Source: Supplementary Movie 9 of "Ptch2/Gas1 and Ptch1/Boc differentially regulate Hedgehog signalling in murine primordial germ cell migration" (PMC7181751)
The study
The authors ask what Hedgehog signalling does in mouse primordial germ cells (PGCs), the precursors of sperm and eggs, during the stage when they migrate to the genital ridges. They use live embryo slices, dissociated cell cultures and biochemistry.

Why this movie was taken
It is one of a set of six (Movies 5-10) comparing solvent, Hedgehog pathway agonists, antagonists and a control compound. Genital ridges from E10.5 Stella-GFP mouse embryos were dissociated to single cells and plated on a mitomycin-C-treated NIH3T3 feeder layer. Here the medium contains 10 µM vismodegib, a Hedgehog pathway antagonist. Green is Stella-GFP, which marks PGCs; it is not a signalling reporter. The grey background appears to be transmitted light, showing unlabelled cells. Single field, laser scanning confocal microscope. The methods give one image every 15 min for 16 h, matching the 64 frames. No clock or scale bar is visible; the delay between drug addition and the first frame is not stated.

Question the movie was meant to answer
How do isolated PGCs move, in speed and distance travelled, when vismodegib is present?

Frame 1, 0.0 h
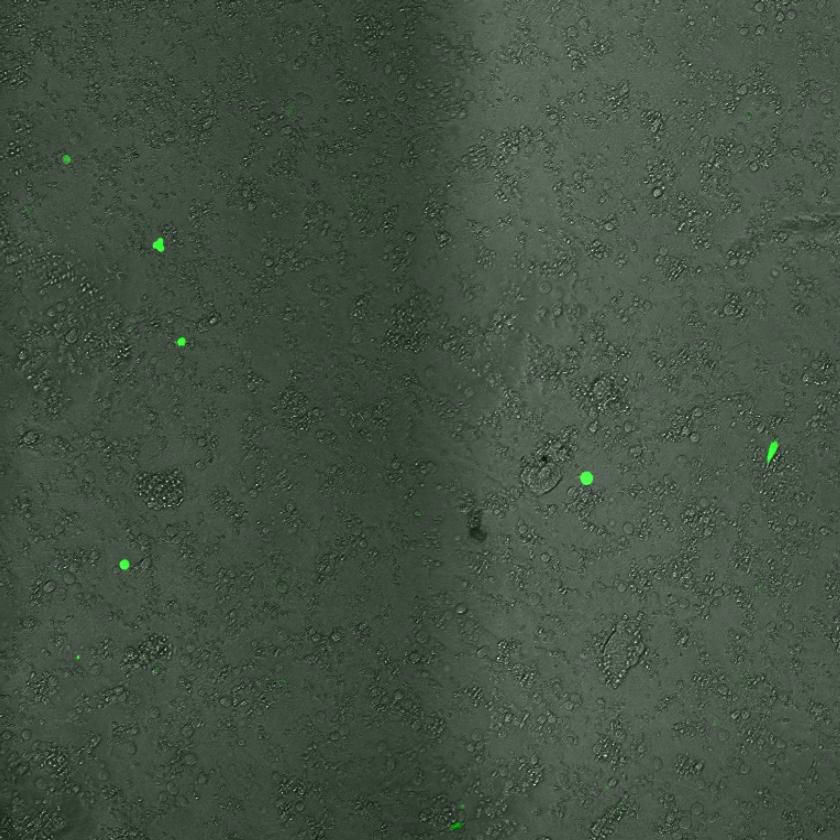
Primordial germ cells (PGCs), taken from the genital ridges just as they would be arriving there, now sit scattered on growth-arrested fibroblasts, without the tissue geometry and local cues of the embryo. In vivo, PGCs crawl from the hindgut to the ridges using actomyosin-driven shape changes and protrusions, with somatic signals such as Kit ligand supporting survival and motility. Hedgehog ligand normally binds Patched and so relieves its inhibition of Smoothened; vismodegib binds Smoothened and blocks its output. The experiment therefore asks how far and how fast PGCs move with that output blocked. NIH3T3 cells are also Hedgehog-responsive, so the drug could act partly through the feeder.

About seven Stella-GFP bodies large enough to be PGCs are present, well separated among unlabelled, granular cells and clumps. Their states differ: several are compact and round, one is lobed (either a protruding cell or a few touching cells), and one is elongated with a tapered end, suggesting attachment and front-rear polarity. Round cells may be weakly attached, preparing to divide, dying or simply not polarised. Shape alone does not establish movement, and with drug presumably already present there is no untreated baseline here.

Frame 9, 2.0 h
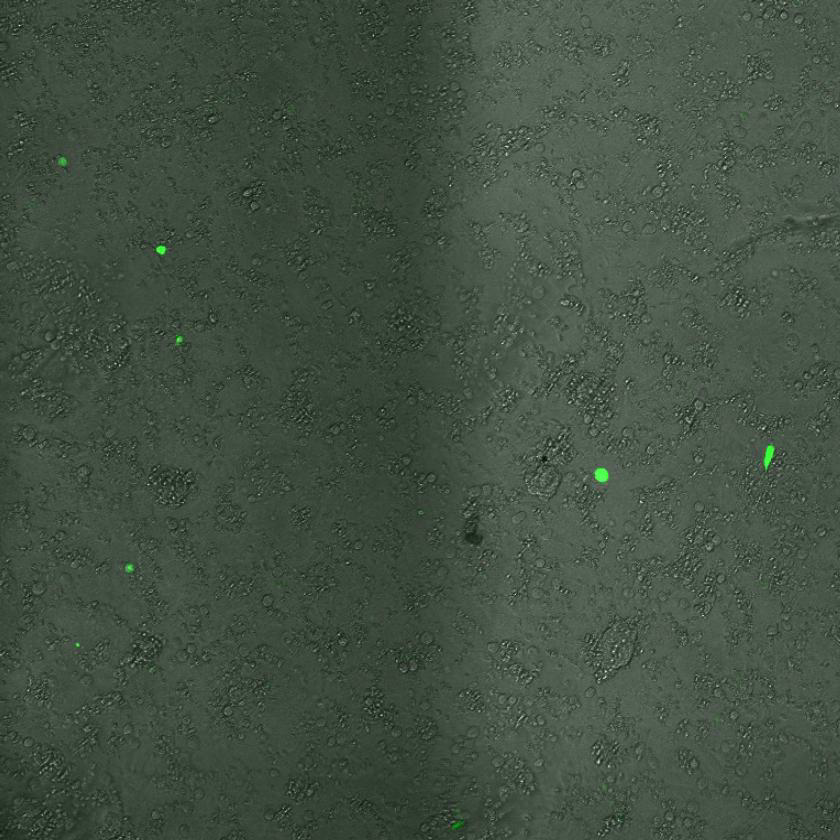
Isolated PGCs can still remodel their cortex and change position in vismodegib, but each behaves differently. The large round PGC first shifts toward the neighbouring granular cell, with a small bump on that side, then reverses and ends about one cell diameter farther away. That back-and-forth path, not shared by its neighbour, suggests weakly persistent motility, probably driven by actomyosin contraction, though passive displacement of a loosely attached cell is possible.

The elongated PGC narrows and lengthens, then thickens and shortens again, yet barely advances: it is polarised and probably tethered. The lobed body alternates between compact and lobed, then between 1.2 and 1.5 h abruptly becomes a smaller round body, losing about a third of its outline and a similar share of its Stella-GFP, and does not regain them by 2.0 h. A cell simply rounding up could shrink in outline, but so sudden a loss fits equally well with a lobe being shed or a touching partner leaving the focal plane, so one cell or several remains open.

Two round PGCs lose much of their Stella-GFP signal, one early and the other after about 1.5 h. Because other PGCs stay bright, general bleaching is unlikely; dying cells leaking GFP or moving out of focus are both plausible. Without the solvent comparison, none of this can be assigned to Smoothened inhibition.

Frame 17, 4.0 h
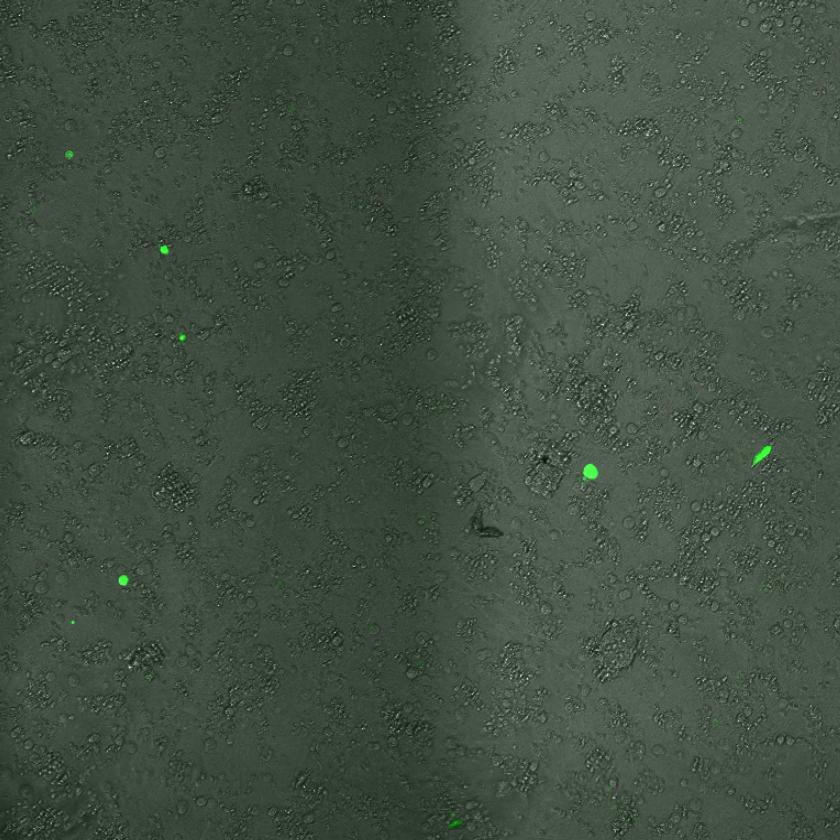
The PGCs keep remodelling their shape and making short moves in vismodegib, none of them far. The elongated PGC first pivots and lengthens; after about 3.2 h its blunt end draws in while its tapered end holds the new ground, so the body shifts by less than its own length. This extension-then-retraction fits actomyosin-driven crawling on a partial anchor and weakens the earlier idea of a fixed tether. The large round PGC turns back toward the granular neighbour, mostly before about 3.2 h, then stalls, with only small transient bumps on its edge: again low persistence.

One dimmed PGC abruptly regains Stella-GFP at about 3.0 h, after shifting roughly a cell diameter. Dying cells do not recover leaked GFP, so a change in focal height, perhaps by crawling over or under feeder cells, is now more likely for it; the other remains dim. A tiny GFP-positive fragment nearby travels farther than any PGC, a reminder that passive transport can also displace loose bodies.

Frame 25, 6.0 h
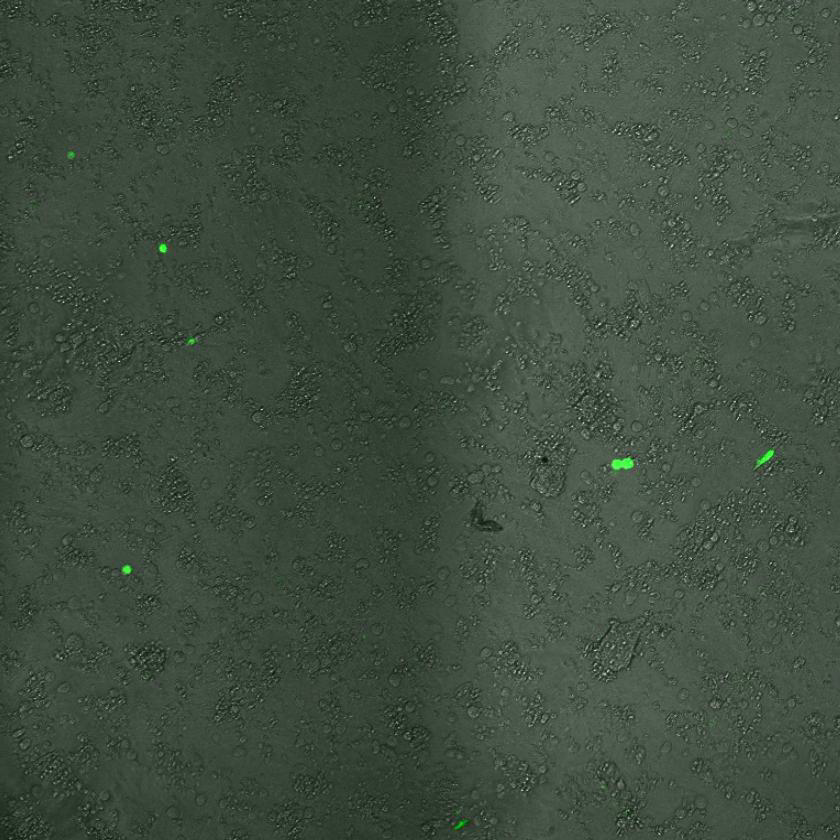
The large round PGC appears to divide, so at least one isolated germ cell can probably enter cytokinesis in vismodegib. It is still single at 4.8 h, and by 5.0 h two smaller, similar-sized Stella-GFP lobes sit side by side, joined at a neck. That fast, symmetric split fits cytokinesis far better than two overlapping cells drifting apart, but no clear gap opens between the lobes, so completed separation is not shown and a temporarily constricted single cell remains possible. Its roundness was therefore probably mitotic rounding at least toward the end, though it had been round for hours, longer than mitosis usually lasts.

The presumed daughters stay touching and in place until about 5.2 h. They then flatten toward each other and shift as a pair, a little over one parent diameter away from the granular neighbour by 5.8 h and about one and a half by 6.0 h. Respreading after mitosis with renewed traction is likely, perhaps with a midbody still linking them; passive drift is possible.

The elongated PGC's tapered end holds its ground while its blunt end swings back out by 4.2 h, undoing the earlier shift of the body; it then pivots and narrows with almost no net advance. The PGC that had regained GFP shifts about one body length but stays essentially round, so crawling and passive displacement cannot be separated; its continued brightness still weakens the cell-death reading.

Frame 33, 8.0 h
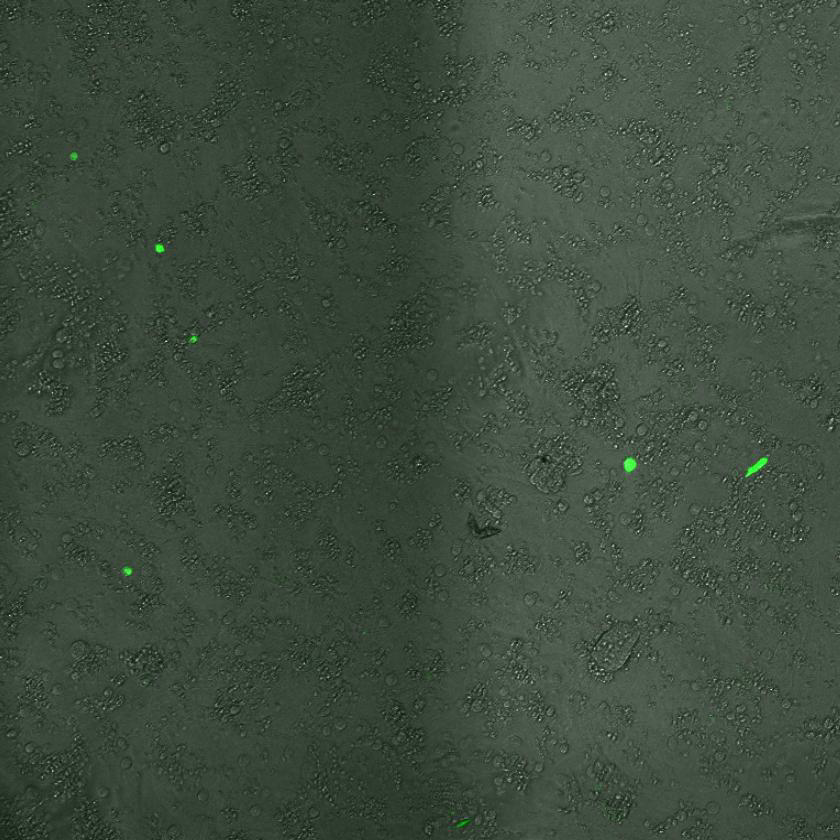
The two presumed daughter cells draw together into a single round Stella-GFP profile. They overlap by 6.2 h, form one lobed mass by 6.8 h and look round by 7.8 h, settling near the site of the daughter farther from the granular neighbour. This could be cleavage-furrow regression, leaving one binucleate cell, or two adherent daughters, one now lying over the other. The round profile is smaller than the parent's before the split but larger than one lobe, which decides neither way. An intercellular bridge could hold daughters together, as mouse PGCs divide with incomplete cytokinesis in the gonad from about E10.5 (PMC8249907), but no bridge or nuclei are resolved.

The elongated PGC first pivots with little advance, then between 7.2 and 8.0 h moves tapered end first by roughly half its length, with its blunt rear following. That supports attached, polarised crawling in bursts. The other PGCs barely move and stay compact.

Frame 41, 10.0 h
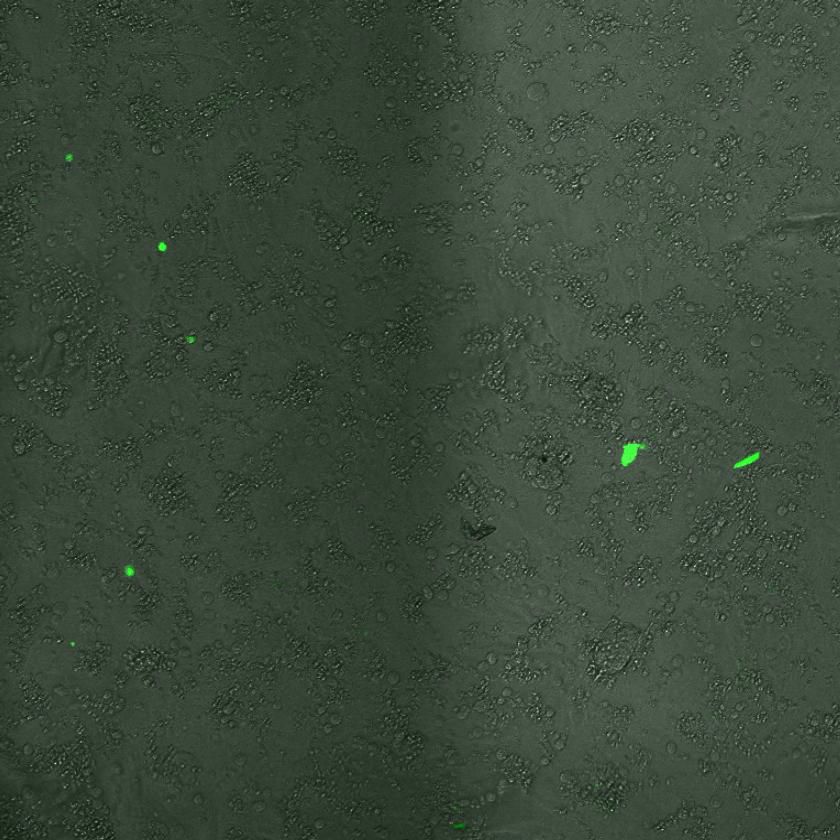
The large PGC profile turns from a rounded state to a spread, polarised one, showing that it can rebuild adhesions and protrude in vismodegib. While still round it shifts by most of its diameter toward the adjacent granular material and tightens into a smaller sphere by 8.8 h. It becomes angular at 9.2 h, then by 9.8 h has spread and sent a thin, uneven process along that material. Actin-driven protrusion with new adhesion is likely, though blebbing could contribute. Bright retained Stella-GFP argues against membrane rupture. One cell or two stays unresolved: the tight sphere is barely larger than a single presumed daughter, which fits stacking or a daughter out of focus, whereas the spread body is continuous and covers far more area than the original parent. Once spread, its centre barely moves: protrusion is not yet translocation.

The elongated PGC advances again, tapered end first, mainly between 8.2 and 8.8 h, shortening as its blunt rear follows. It then re-extends and pivots with little further advance, repeating the burst-and-pause pattern.

The other PGCs barely move, but the one that dimmed and recovered before does so again, fading at 9.0-9.5 h and bright by 10.0 h, which fits a changing focal height better than death. A tiny Stella-GFP spot appears by 9.0 h close to where the earlier travelling fragment was last seen, so it is probably the same fragment back in focus.

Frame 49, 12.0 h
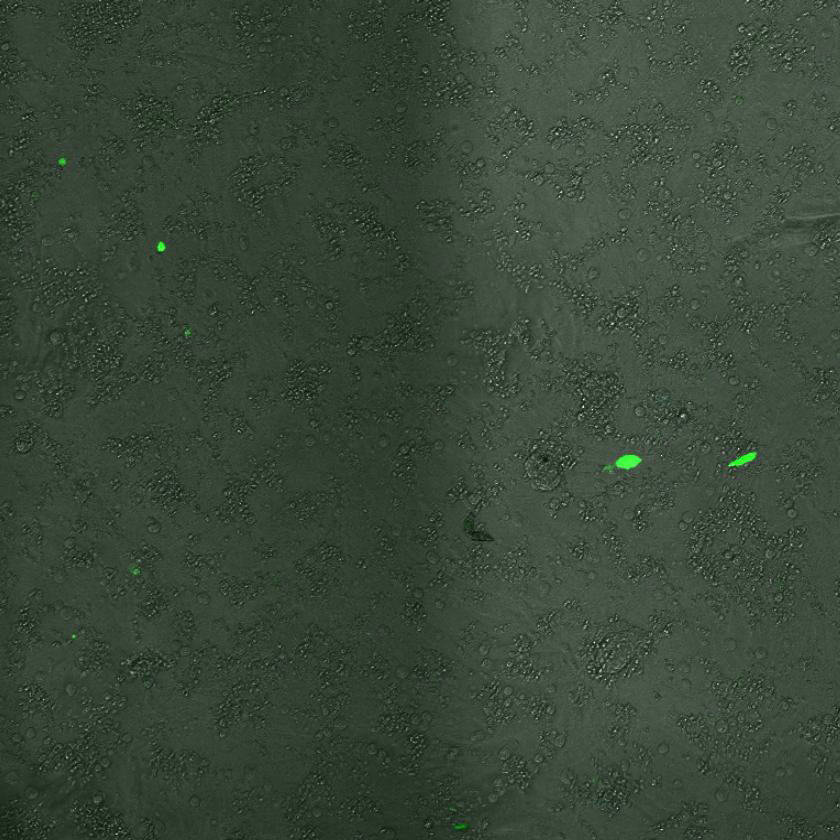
The large PGC keeps probing its surroundings but does not hold a stable front, so its activity yields almost no travel in vismodegib. It withdraws the process it extended along the granular material by 10.2 h, is irregular with projections on several sides by 10.8 h, and bears a small projection or bleb on the side away from the large granular clump at 11.0 h. It then smooths into an oval and, by 11.8-12.0 h, is spindle-shaped with a faint, beaded process toward the clump. Because the body had edged slightly toward the clump, a new protrusion is somewhat likelier than a retraction fibre, but the shape cannot settle it.

The elongated PGC stays polarised but pauses, shifting only a small fraction of its length.

Two small PGCs lose most of their Stella-GFP, mainly after 11.2 h, while another nearby stays bright. One of them first becomes two overlapping lobes, at about 11.0-11.8 h, and leaves a faint halo with a brighter spot. Fragmentation or blebbing during cell death could do this, but this PGC has already faded and recovered twice, so a focal shift is at least as likely. Neither loss can be attributed to Smoothened inhibition here. A further small round PGC shifts by about one of its own diameters without visible polarity.

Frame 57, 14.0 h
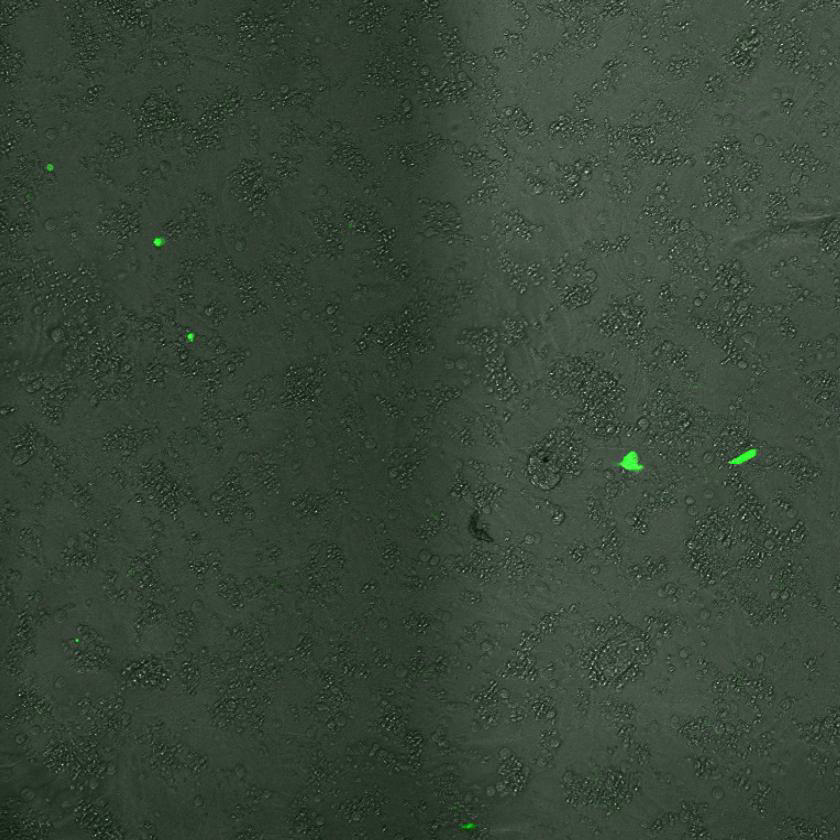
The large PGC keeps switching the side on which it protrudes, so its cortical activity still produces almost no travel in vismodegib. The beaded process toward the large granular clump shortens by 12.2 h as a fainter one appears on an adjacent side and persists to 13.0 h. By 13.0 h the cell has again sent a beaded process toward the clump, so two sides are active at once; it then rounds and turns triangular with low projections by 14.0 h. Probably no single actomyosin front becomes dominant or gains enough adhesion to pull the body.

The elongated PGC remains polarised but paused, making this its longest stall so far.

One small PGC that had faded regains Stella-GFP from 12.2 h and is a compact, bright body by 14.0 h, so a focal shift is the likelier reading for it. The other brightens briefly at 13.2 h, about a body length away, then is nearly lost by 13.8 h: refocusing or death remain possible. The PGC that began the movie lobed stretches into two unequal lobes at 12.5-13.2 h, one dimmer, then is round again by 14.0 h without travelling; a transient protrusion or a second body partly in focus would both fit. Another small round PGC shifts about one and a half of its own diameters, steadily through the interval and in one direction, without visible polarity, so crawling and being carried by feeder cells are both plausible.

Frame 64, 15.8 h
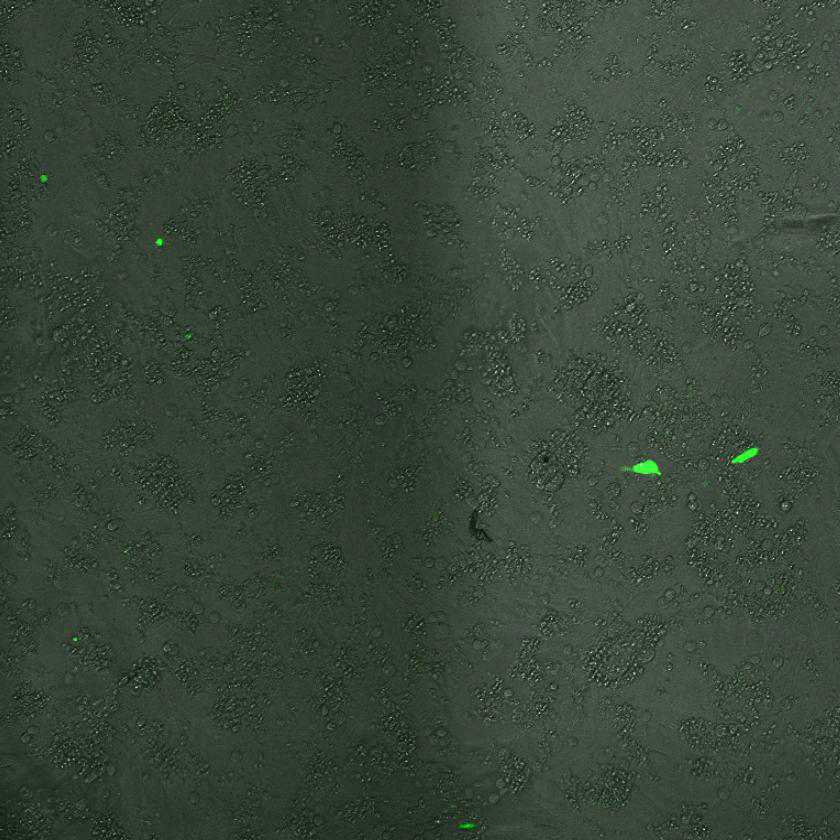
The large PGC finally turns its shape changes into a short move, so vismodegib does not prevent brief directed translocation. It is mostly compact at 14.2 h with a small point on the side away from the large granular clump, extends lobes on that side at 14.5 h and a thin process by 14.8 h. Its body follows by 15.0-15.2 h, advancing somewhat less than its own length. My 14.0 h idea that no front becomes dominant therefore needs softening: one side probably won long enough to adhere and pull. The advance then stops, and by 15.8 h a thin process points back toward the clump. Because it was not evident at 15.5 h, a new opposing protrusion is likelier than a retraction fibre, again suggesting unstable polarity.

The elongated PGC stays polarised but stalled. A small round PGC continues in the same direction as before, by about one and a half of its diameters and mostly before 15.0 h, still without visible polarity, so passive carriage remains possible. Another small PGC dims after 15.2 h, through refocusing or death. Whether such burst-and-pause motion reflects blocked Smoothened requires the solvent movie.

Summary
Isolated primordial germ cells (PGCs) remain dynamic in vismodegib, which blocks Smoothened output, but rarely turn shape change into sustained travel. Crawling needs protrusion, adhesion and actomyosin contraction to persist along one axis, and here that axis is usually short-lived or stalled. Other work finds that mouse PGCs lack cilia and respond through a noncanonical Smoothened route involving Src and CREB (PMC10387110), which could act on motility; this movie does not report it.

The elongated PGC stays polarised throughout. A small shift at 3.8-4.0 h is undone by 4.2 h, so nearly all its net travel comes between 7.2 and 8.8 h; it then stalls for about 7 h. The large PGC is round at first and moves back and forth. It forms two similar profiles at 5.0 h, which shift together by 6.0 h and merge into one by 7.8 h. After 9.2 h it spreads, repeatedly changes its protruding side, and makes a short advance at 14.2-15.2 h.

Smaller Stella-GFP bodies mostly stay round. The initially lobed one abruptly loses about a third of its outline at 1.2-1.5 h and ends near its start. Several fade and some recover, one of them repeatedly, so lost signal does not reliably mean death. A PGC in the solvent movie also fades over hours and returns bright by 8.0 h, so this is not a drug-specific sign. Smoothened was not measured, and the drug may also act through the feeder.

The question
In vismodegib, these PGCs move slowly, intermittently and over short distances. Comparing 0.0 with 15.8 h, the large PGC is displaced about four of its initial diameters, much of it between 4.0 and 8.0 h around the apparent division. The elongated PGC is displaced about one body length. A small round PGC is displaced three to four of its own diameters, mostly on one persistent path after 9.2 h, possibly carried by feeder cells. If the large PGC started 12-15 µm wide, its net rate is only about 3-4 µm/h; its path rate, near 12-15 µm/h at 15-min sampling, is an upper estimate because it includes measurement jitter.

The movie answers partly. Tracked the same way over 2-h steps, PGC-sized bodies here move a little less than in the solvent movie (median about 3.8 against 4.7 pixels per hour) and about half as much as in the Shh-N movie (7.4), but only four to nine tracks per field were usable. The ranges overlap, the large PGC here exceeds the solvent median, and the cyclopamine field was faster than solvent. The direction agrees with the reported inhibition of PGC motility by Smoothened antagonists (PMC10387110), but these single fields cannot establish it.

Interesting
1. The large PGC splits at 5.0 h and appears single by 7.8 h. This could be furrow regression giving a binucleate cell, or sister cells held together by adhesion or an intercellular bridge. PGCs in the Shh-N and purmorphamine movies also form two bodies and then one spread body, with a clear gap between the two in Shh-N, so the behaviour does not need vismodegib and rejoining sisters are plausible. Apparent splitting is fairly certain; its cause is not. Test with histone and membrane reporters, z-stacks and TEX14 staining.

2. The large PGC protrudes on successive sides but seldom moves (9.8-14.0 h), while the elongated one keeps its axis even when paused. Polarity stability and adhesion may therefore limit travel separately. I am moderately confident in the behaviours, less so in the mechanism. Test with F-actin and myosin reporters, traction microscopy and defined substrates, with and without drug.

3. The two largest PGCs remodel strongly, whereas smaller Stella-GFP bodies mostly stay round and some flicker in brightness. They may differ in health, attachment or focal height. Confidence is low with so few cells. Test with viability dyes, PGC markers, KIT staining and z-stacks.

